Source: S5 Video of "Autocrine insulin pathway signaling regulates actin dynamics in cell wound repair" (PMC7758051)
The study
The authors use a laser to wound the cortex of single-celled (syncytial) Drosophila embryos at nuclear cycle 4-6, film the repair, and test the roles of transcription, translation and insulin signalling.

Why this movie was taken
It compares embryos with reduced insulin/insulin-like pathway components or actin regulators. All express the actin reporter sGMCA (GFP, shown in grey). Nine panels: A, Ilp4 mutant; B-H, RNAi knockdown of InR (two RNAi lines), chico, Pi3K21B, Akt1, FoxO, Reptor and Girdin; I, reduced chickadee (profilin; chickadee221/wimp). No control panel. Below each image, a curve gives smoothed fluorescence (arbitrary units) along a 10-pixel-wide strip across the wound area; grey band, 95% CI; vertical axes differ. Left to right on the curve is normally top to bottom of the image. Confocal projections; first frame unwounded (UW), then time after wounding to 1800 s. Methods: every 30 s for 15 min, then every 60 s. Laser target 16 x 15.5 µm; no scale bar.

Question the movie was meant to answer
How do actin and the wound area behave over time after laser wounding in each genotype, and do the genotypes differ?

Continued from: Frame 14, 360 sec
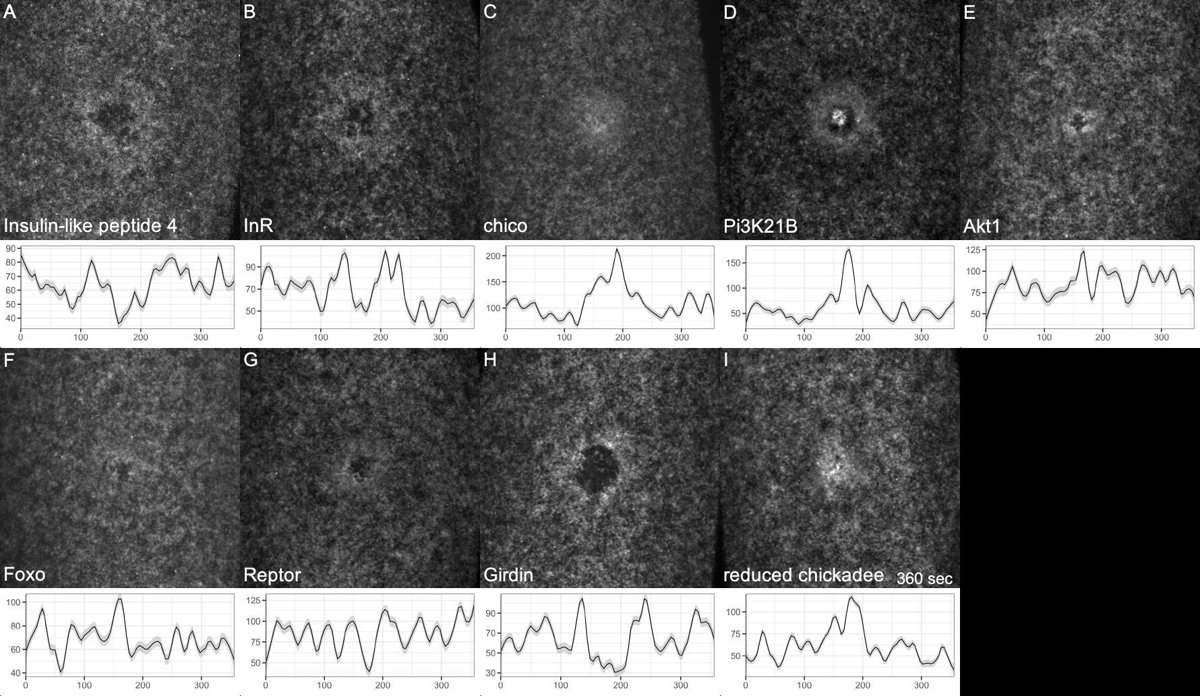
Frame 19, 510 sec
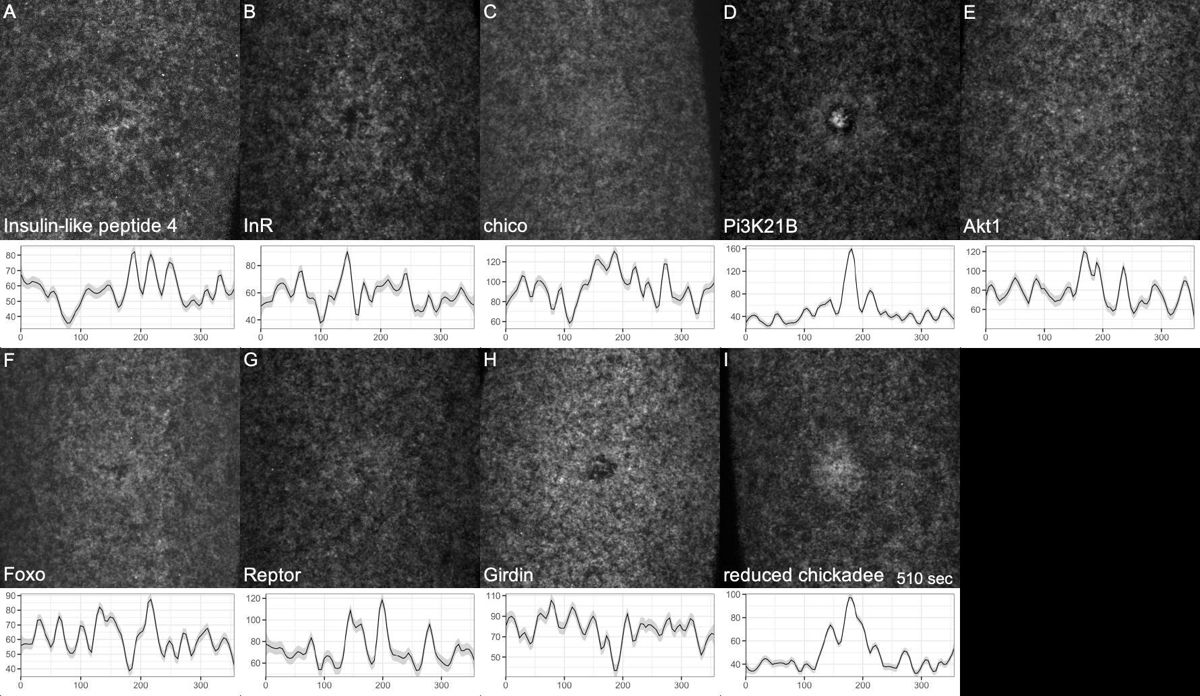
The cortex is now restoring an even actin mesh over most wounds, and the remaining holes disappear at different rates. Ilp4 and Reptor largely fill, and Akt1 blends into its surroundings, while InR and FoxO keep small dark gaps.

Girdin closes most in this interval: its hole loses about 70% of its area, shrinking steadily until about 450 s and then pausing as a narrow, ragged trough with actin specks inside. Its rim stays about as bright while the surrounding mesh brightens, so the ring's excess over nearby cortex drops from about 40% to 20%. The ring was still present during most of this shrinkage, so its contraction, mesh growing in from the margin and actin assembling inside the hole could all contribute.

Chico clears its wound actin steadily, from about 210 to 130, which suggests continuing net disassembly. Reduced chickadee clears slowly: its cluster loosens into a diffuse disc still more than twice the dimming distant cortex. The study's controls (S2 and S3 Videos) hold even brighter discs at this time, so this persistence does not point to slow filament turnover from low profilin. Pi3K21B also retains its bright core and dark gap while its outer halo fades.

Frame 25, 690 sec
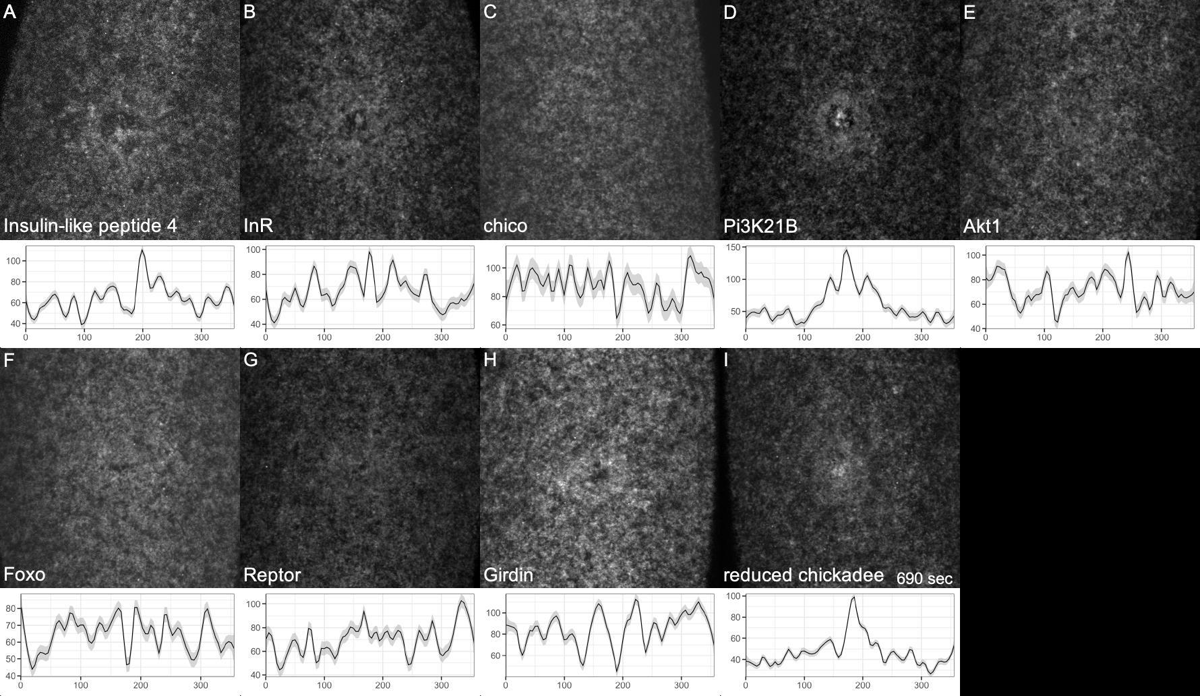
The embryos are now in late repair, with the cortex evening out its mesh at different rates. Girdin's gap shrinks gradually to a small dark spot barely distinguishable from its coarse mesh, so its slow closure nearly catches up with the others. FoxO and Akt1 largely blend into their surroundings, while InR keeps a small central gap inside a weak actin halo.

Chico loses its central excess, leaving a profile that only fluctuates, as expected once wound-induced filaments have been disassembled or dispersed. Reptor's profile also flattens, but its old site, averaged over its area, is still about a quarter brighter than nearby cortex, so its clearance is incomplete. Reduced chickadee still peaks near 100 over a distant cortex near 40, though now mostly as a small bright core inside a weaker disc. One of the study's controls has nearly cleared by this time and another keeps a comparable patch (S2 and S3 Videos), so this lies within normal variation.

Pi3K21B's core begins to fragment around dark specks, and the mesh around it brightens into shoulders near 100. This reverses the earlier halo fading and probably reflects actin spreading from the core or renewed local assembly.

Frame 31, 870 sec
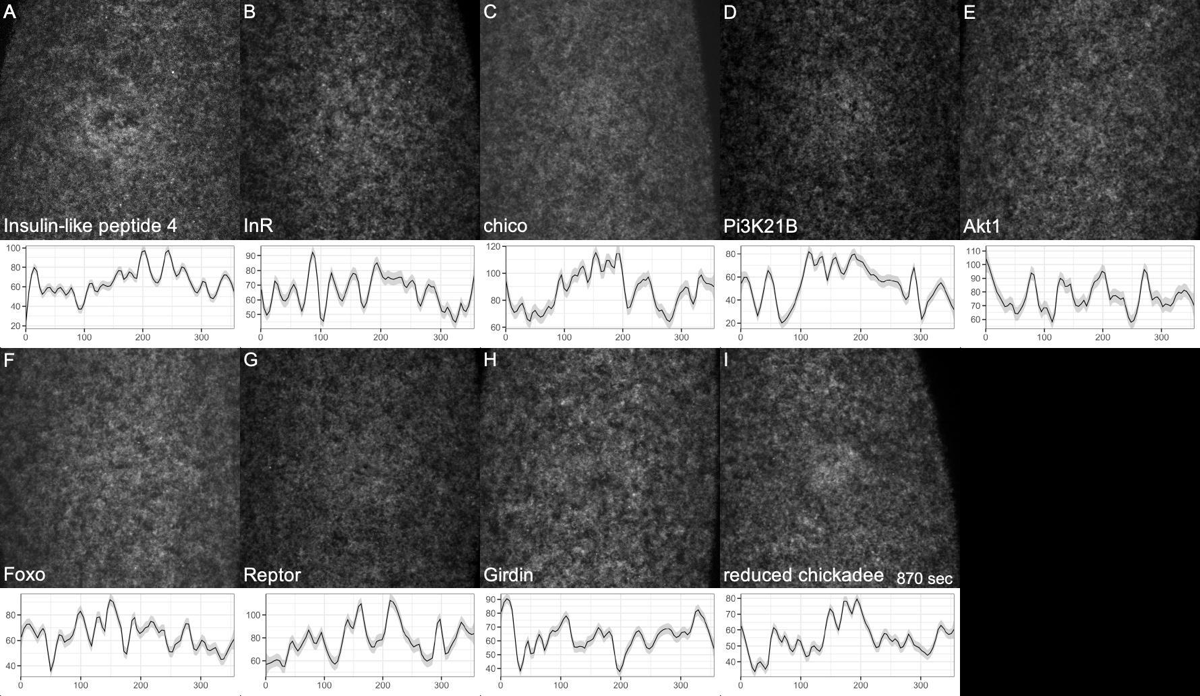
The cortex is dispersing its last concentrated wound actin, and most embryos now have a nearly continuous mesh. Pi3K21B changes most: its core peak falls from about 145 to 80 and merges into a broad, weak plateau, while the dark specks largely fill. Together, the falling peak and spread outline suggest filament disassembly plus exchange with the surrounding mesh. InR loses its small gap and Girdin's fades to a faintly darker patch, so slow closure in both ends in mesh restoration. Girdin's whole cortex also dims, which could be bleaching, focus or a cortex-wide change.

Reduced chickadee's compact spot broadens into a diffuse patch, peaking near 80 instead of 100, so its actin spreads as well as dims; a control embryo of the same study also still holds a diffuse patch (S3 Video).

Actin can also return late. Ilp4 develops a clearer halo around a small dark centre, its old site rising to about 20% above nearby cortex. Chico's profile regains a broad central excess (about 110 over 70–80), but averaged over the area its old site is only about 15% brighter, so this return is slight. Renewed local assembly is probable in Ilp4, although cortical curvature or focus could contribute.

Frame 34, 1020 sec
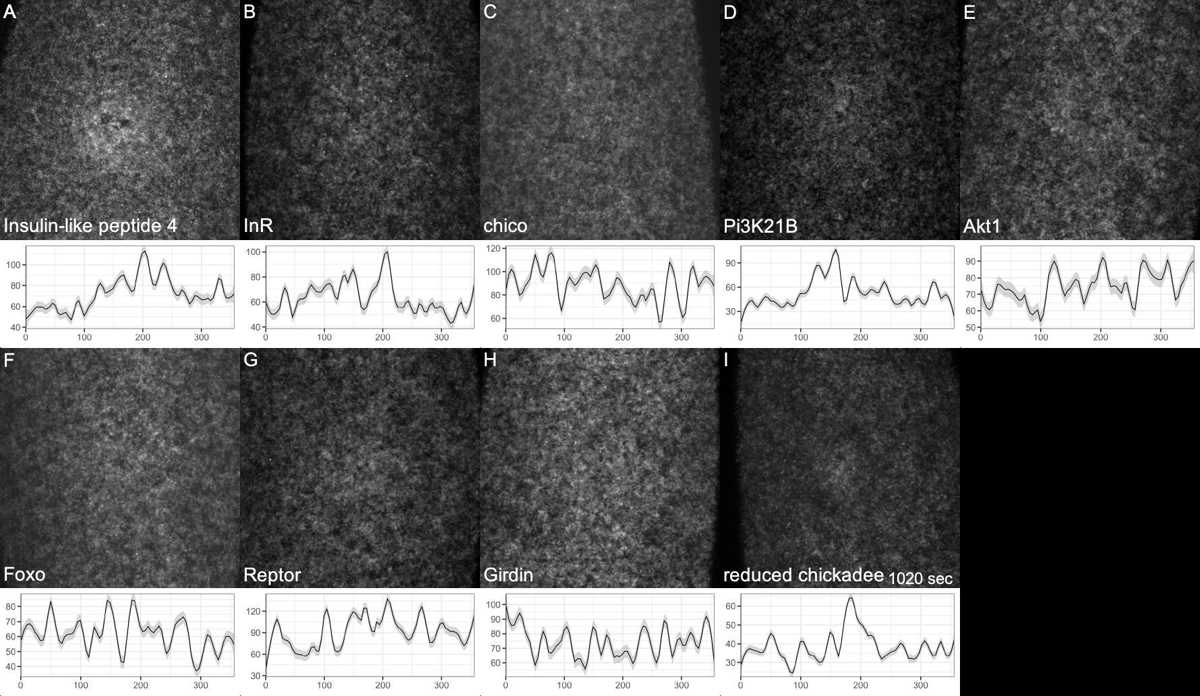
Most wounds are now closed, but the cortex is still cycling actin at several old wound sites instead of steadily clearing it. Ilp4's halo strengthens around its small dark centre (peak near 98 to 112), and InR recovers a central peak near 100–110 over about 55. Reptor also becomes brighter centrally. Pi3K21B's broad plateau narrows to a peak near 105 over 40, but the average excess over its old site stays near 1.5-fold, so its actin is concentrating rather than clearly increasing. Renewed assembly or contraction of nearby mesh could explain these changes, and cortical curvature could exaggerate them.

Chico goes the other way: its slight late excess disappears by 960 s, so that return was transient. Akt1 and FoxO profiles show only fluctuations.

Reduced chickadee keeps dispersing, from near 80 to 64, but the distant cortex dims too (about 50 to 36), leaving its relative excess little changed. Girdin's whole cortex brightens with a finer mesh, so bleaching cannot explain its earlier dimming. Cell-cycle-linked remodelling is possible, though embryo movement or focus could contribute.

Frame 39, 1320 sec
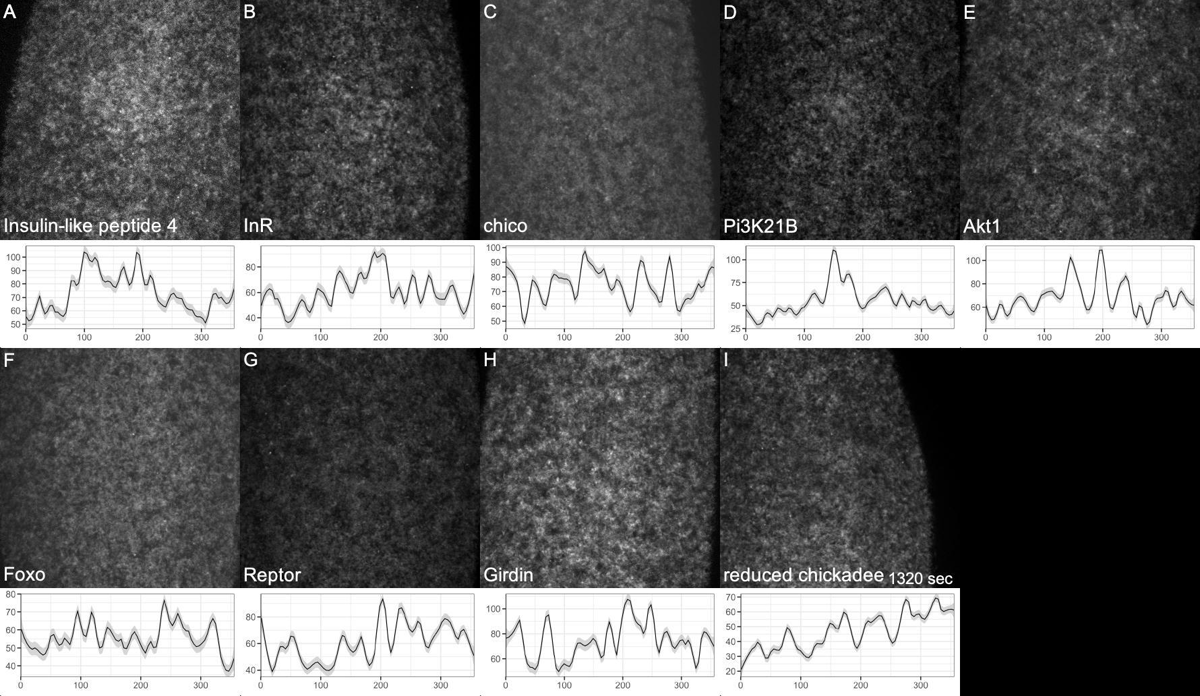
The cortex is finishing its clearance of wound actin in some embryos, while others hold a modest excess at the old site. Reduced chickadee finally loses its patch: the peak holds near 64 until 1080 s, spreads into a plateau near 45 by 1140 s, and is indistinct in the profile by 1260 s. A control embryo of the same study keeps its patch until about 1200 s (S3 Video), so clearance with little profilin is not clearly late. The final one-sided rise in its profile accompanies the embryo's edge moving into view, so curvature or embryo movement, not repair, is the likelier cause.

Ilp4 fills its last dark centre by about 1140 s as its halo broadens into a diffuse patch (about 80–100 over 55–65), consistent with mesh rebuilding and actin spreading outward. Pi3K21B keeps a central peak near 100–110 throughout, and InR a weaker, broader excess.

Reptor's whole cortex dims from about 1200 s, while Girdin's mesh brightens to about 1200 s and then coarsens into bright clumps. These cortex-wide changes could reflect nuclear-cycle remodelling, though focus could contribute.

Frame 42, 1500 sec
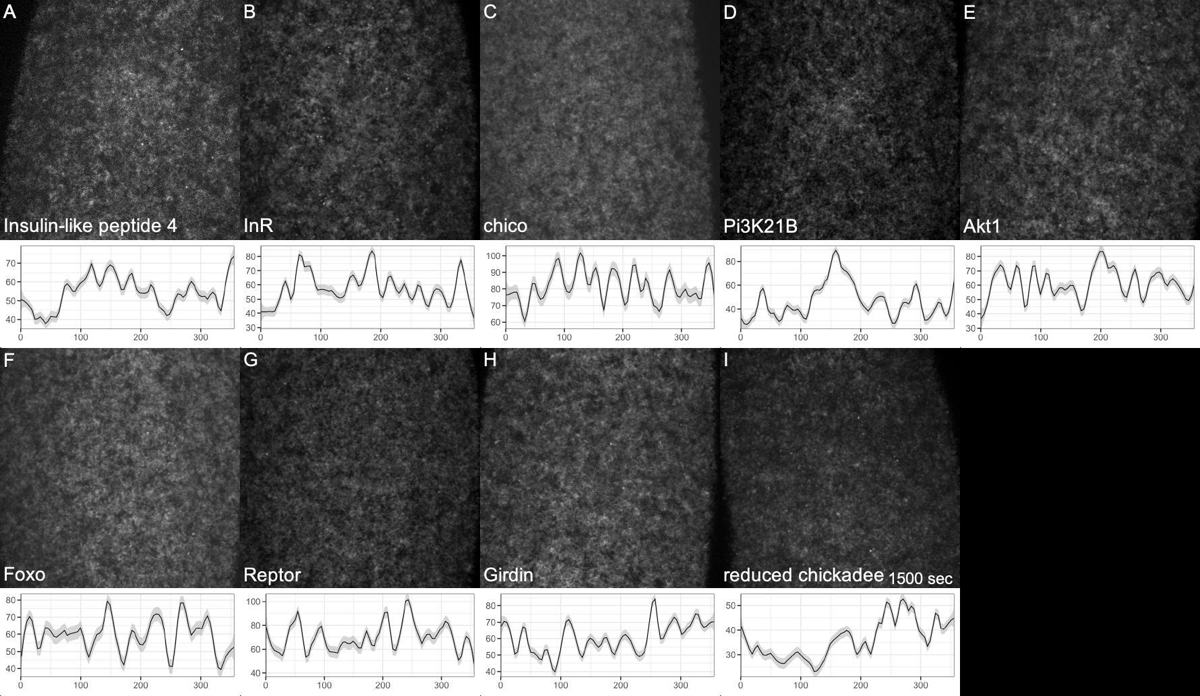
The cortex is evening out its remaining wound actin, and most embryos now show only mesh without a hole or ring. Ilp4 disperses its diffuse patch: the central peak stays above 90 until 1440 s, then drops to about 60–70 over 40–55, while nearby cortex also dims. InR narrows to one peak near 110 at 1380 s, then loses its distinct central excess, so its late accumulation was not permanent. Net disassembly and filament exchange with nearby mesh would both fit.

Pi3K21B alone keeps a clear central peak, near 90 over about 40. Wound actin there persists longer than under low profilin, though one embryo cannot make this a genotype effect.

Whole cortices pulse. Girdin's dims by about a third to a low near 1440 s as its clumps relax into finer mesh; with its earlier lows near 390 and 900 s this makes a rhythm of about 9 min. Reduced chickadee brightens broadly to a high near 1380 s, about 8.5 min after its last, then dims. Reptor's cortex recovers from its low near 1300 s. Nuclear cycles 4–6 take about 30 min together and bring strong cortical contractions (PMC10645513), so cell-cycle remodelling is the likelier cause, although no nuclei are visible here. Reduced chickadee's profile stays one-sided although the edge has receded, so edge curvature explains it only partly; tilt or uneven cortical actin could contribute.

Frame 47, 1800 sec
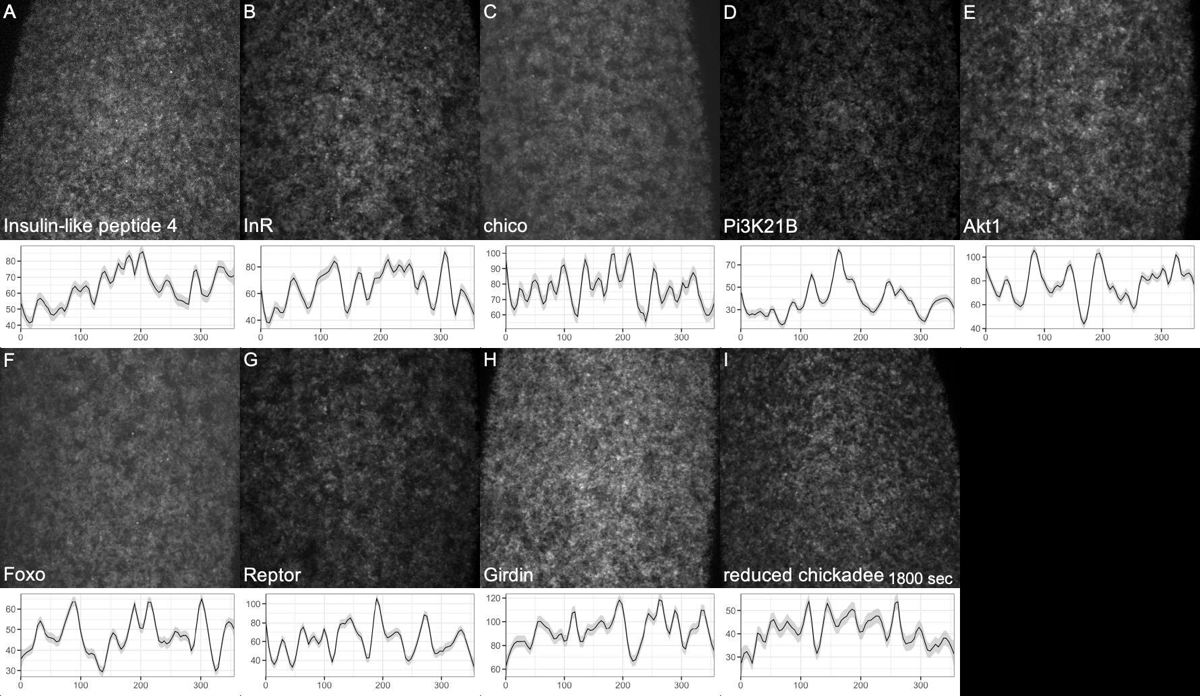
The cortex ends the movie as a continuous actin mesh in every embryo, with no hole or compact ring. None of these reductions prevents closure within 30 min, although the embryos reached it by different routes, and all assembled their rings later than the study's controls (S2 and S3 Videos). With one embryo each, the differences between panels cannot be assigned to genotype.

Two old wound sites still carry extra actin. Pi3K21B keeps a narrow central peak near 85–95 over roughly 30–45, consistent with slow local turnover or continued assembly. Ilp4 regains a broad excess, rising from about 70 to 85, so its earlier dispersal was incomplete.

Elsewhere, whole cortices change. Girdin brightens from about 60 to 95 by 1740 s, on the rhythm of its earlier highs, and Reptor rises and then dims, so nuclear-cycle remodelling probably contributes. Akt1's mesh becomes coarser, and chico's sharpens and then softens. FoxO's profile declines while its image stays as bright but loses fine detail, so focus is the likelier cause there. Reduced chickadee dims until 1680 s, then brightens by 1800 s as its one-sided profile disappears, so that asymmetry was not a lasting repair defect.

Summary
The syncytial embryo repairs a laser hole by gathering actin around it, drawing the margin inward, rebuilding mesh and then removing the excess filaments. The intact cortex (UW) lost sGMCA signal at 0 s, and the actin-free area widened until 30–60 s, as expected of a cortex under tension. Actin rims appeared by 60–90 s and flanked every wound by 120 s, probably through local assembly plus inward flow, and every hole was narrowing by 90 s. By 270 s chico, Pi3K21B and reduced chickadee had filled with dense actin, whereas InR, Akt1, FoxO and Girdin lost interior actin they had briefly gained. By 360 s several rims were being dismantled around holes still open. Girdin kept the widest hole, which shrank steadily to about 450 s, paused, and was barely visible by 870 s. Ilp4 filled its last dark centre by about 1140 s. By 1800 s every cortex was continuous mesh, with local excess remaining only in Pi3K21B and, more broadly, Ilp4.

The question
Partly answered. The movie shows actin and wound behaviour clearly: every embryo loses actin, recoils, builds a rim, closes and largely restores its mesh (UW, 0, 60, 120 and 1800 s). The embryos do differ. At 120 s their actin ranges from sharp rims to broad halos; at 360 s Girdin is widely open, several others keep small holes, and chico, Pi3K21B and reduced chickadee have central actin; at 870 s Ilp4 still has a halo and reduced chickadee a patch. This movie has no control, but two control embryos from the same study (S2 and S3 Videos) have a thick, continuous ring at 60 s, a shrinking hole by 90 s and a solid actin disc by 210 s. Beside them, all nine embryos build rings late, several open for longer, and several lose their rims before closing. That fits the reported weak, fragile rings and delayed closure after insulin-pathway knockdown (PMC9497110). Reduced chickadee is closest to the controls from 210 s on, and its slow clearance resembles the S3 control. How much genotype causes remains open, because there is one embryo each, no knockdown measurement shown, and unequal focus and brightness.

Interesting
1. Interior actin was built and then lost (InR, Akt1, FoxO and Girdin, 120–270 s), which neither control shows in that period. Early mesh may be unstable until anchored to new membrane or to a strong ring. The loss is clear; its cause is uncertain, since deeper actin could leave the projection. Imaging z-stacks with membrane and actin markers together would test this.

2. Closure continued as rims weakened. Girdin's hole lost most of its area between 240 and 450 s while its rim's excess over nearby cortex fell from nearly 60% to about 30%, and Ilp4's hole closed as its rim faded (360–510 s). Mesh growth may help finish closure, but a rim was still present, so contraction is not excluded. Imaging myosin and tracking mesh flow, with acute Arp2/3, formin or myosin inhibition, would separate them.

3. Whole-cortex actin pulsed. Girdin's cortex was dimmest near 390, 900 and 1440 s, and reduced chickadee's brightest near 870 and 1380 s, intervals of about 8–9 min. Nuclear cycles 4–6 together last about 30 min and contract the cortex (PMC10645513), so the cell cycle is a plausible driver, with moderate confidence because focus and curvature also vary. Late returns of wound actin (InR at 960–1020 s, Ilp4 after 600 s; chico only slightly) may be linked. A nuclear marker in unwounded embryos would test it.

